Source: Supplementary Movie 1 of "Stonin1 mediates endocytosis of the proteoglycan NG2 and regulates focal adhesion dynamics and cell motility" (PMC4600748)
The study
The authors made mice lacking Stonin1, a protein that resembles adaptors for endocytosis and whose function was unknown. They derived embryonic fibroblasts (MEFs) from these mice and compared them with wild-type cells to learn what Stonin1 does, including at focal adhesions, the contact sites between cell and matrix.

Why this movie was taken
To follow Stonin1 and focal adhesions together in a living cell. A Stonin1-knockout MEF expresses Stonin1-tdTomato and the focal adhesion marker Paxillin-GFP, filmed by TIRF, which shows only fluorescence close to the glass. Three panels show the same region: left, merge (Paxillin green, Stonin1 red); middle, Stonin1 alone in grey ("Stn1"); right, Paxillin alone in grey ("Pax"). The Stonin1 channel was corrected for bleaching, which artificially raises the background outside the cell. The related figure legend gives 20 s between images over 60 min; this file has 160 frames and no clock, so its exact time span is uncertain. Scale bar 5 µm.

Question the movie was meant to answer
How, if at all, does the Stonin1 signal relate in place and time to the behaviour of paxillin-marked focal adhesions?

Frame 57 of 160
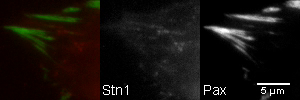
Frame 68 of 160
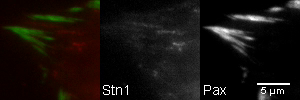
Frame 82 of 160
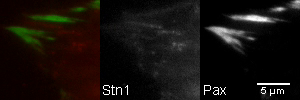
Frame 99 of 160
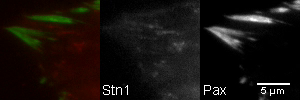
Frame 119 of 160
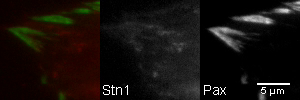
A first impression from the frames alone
Stonin1 keeps the position, length and tilt of dissolved adhesions for over half an hour. Frames: both weak paxillin streaks reach background by about frame 65-68. Thin Stonin1 lines then occupy the same two sites with nearly the same tilt, and they are still there at frame 160. The lines stay in place while the plaques on either side retract and regrow. Established (cited in the notes): clathrin pits last about 1 min and plaques about 4-5 min in Swiss 3T3 cells (PMC2731173). In C2C12 cells, Stonin1 marks alphaVbeta5 adhesions that have lost paxillin (PMC10920918). Inference: the adhesion may be converted into a lasting paxillin-free structure, a footprint of the old one, so Stonin1 may not be there for a brief round of integrin uptake. At 20 s per frame the persistence is about 30 min.

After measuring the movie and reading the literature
Stonin1 outlines two vanished adhesions for half an hour
When two neighbouring contact sites of one fibroblast lost the adhesion protein paxillin, Stonin1, which was already there, stayed as two lines in the same places to the end of the film, which fits a process the same group described later.

A focal adhesion is a patch where a cell grips its surroundings, and paxillin is one of its standard markers. The first reader saw two weak paxillin streaks vanish while thin Stonin1 lines stayed until the film ended. Both lines are real. On the inner streak paxillin drops from 74.5 to about 4 by frames 71-80, while Stonin1 contrast rises from 6.8 to 20.2 and is still 16.5 in the last ten frames; the outer streak does the same more faintly. The two proteins' ridges coincide within about a pixel, 0.15 µm, and the inner line holds its length and centre for about 95 frames, roughly 27-32 minutes. Randomly placed lines never reach the inner line's contrast and exceed the outer one's in 1% of placements.

Several measurements narrow the claim. Stonin1 is on both streaks from the start and strengthens as paxillin retreats from the outer end inward. Of 11 sites in this cell that lost paxillin, only these 2 clearly keep a line; the largest, in the fan, had no Stonin1 before or after. Stonin1 also persists where there was never paxillin, at least as well. So long life belongs to many Stonin1 structures here, not to former adhesions as such, and having Stonin1 early does not specifically mark future remnants.

The source paper chose these same streaks, FA1 and FA2, and shows Stonin1 in their outlines at 0 and 22 min. It gives one summed Stonin1 value per adhesion and reads the signal as endocytic removal. Elsewhere it shows Stonin1 fading when an adhesion regrows and Stonin1/NG2 structures that disappear together.

The explanation is in print. In 2024 the same group showed in muscle precursor cells that focal adhesions lose paxillin and gain stonin1 while integrin beta5, size and shape stay constant for 105 min, and that stonin1 stays in networks for over three hours although its molecules exchange. I put about 75% on the same conversion at these two streaks. This is inference: no integrin, clathrin or talin was imaged, no turnover was measured, and no second movie exists. Matrigel, the coating here, suppresses such adhesions in the later study, which counts against it. Nor does a lasting line rule out uptake there.

The observation is sound for two streaks in one cell; the idea behind it is known. What is left is the setting, a Stonin1-re-expressing fibroblast on Matrigel.

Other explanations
1. Repeated short-lived clathrin-coated structures at a fixed hot spot, about 10%. For: the source places Stonin1 at peripheral coated pits; other Stonin1 structures disappear within minutes. Against: contrast never below half its mean in 95 frames; PMC10920918 reports stonin1 stable while clathrin puncta come and go. Not decided here: 20 s sampling and noise.

2. Membrane fold or thick ridge with cytosolic tdTomato, about 8%, more for A than B. For: line A is faint, P=0.010, between two bright plaques. Against: B is spotty, fixed, and co-linear with the earlier paxillin while the plaques change shape. Would need interference reflection or a membrane dye.

3. Fibrillar adhesion or endocytic proteins gripping a matrix fibre, about 5%. For: thin, long, inward. Against: the line does not move inward; no tensin or fibre was imaged, so untested.

4. Bleed-through, drift or bleach correction, below 2% for the existence of the lines. Red stays when green goes and bright plaques lack red lines; Stonin1 pattern drift is 1 px or less. Bleach correction makes long-term amplitude unreliable.

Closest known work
Nearest: PMC10920918 (opened; Lukas et al. 2024, same group). Same: focal adhesions lose paxillin and gain stonin1 in place, scaffold size and shape constant over 105 min; stonin1 stable for more than 3 h in networks; sliding adhesions lose paxillin distally and stonin1 takes over there (described for retraction fibres). Differs: C2C12 cells, genome-edited stonin1, integrin imaged; here a knockout MEF with re-expressed tagged Stonin1 on Matrigel. Left as new: only the setting, in 2 streaks of 1 cell.

PMC10225744 (opened). Reticular adhesions lack talin and paxillin, sit at flat clathrin lattices and can significantly outlast focal adhesions. Differs: no Stonin1 in the passages read; stresses assembly at lattices.

PMC9234671 (abstract in search only). alphaVbeta5 in focal adhesions or flat clathrin lattices; keratinocytes, no footprint.

PMC4846324 (abstract in search only). Dab2 binds integrin beta3 clusters when force is inhibited; another adaptor and integrin.

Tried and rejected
Pre-marking as predictor: not specific to lost adhesions. Footprint as a general rule: 9 of 11 sites leave no clear line. Puncta turnover by autocorrelation: controls behave similarly, so not used. Moment-based tilt: does not match and is contaminated; ridge positions used. Time calibration from the Fig. 2f FA3/FA4 curves: not reproduced with fixed boxes; eye-matching to Fig. 2d used.

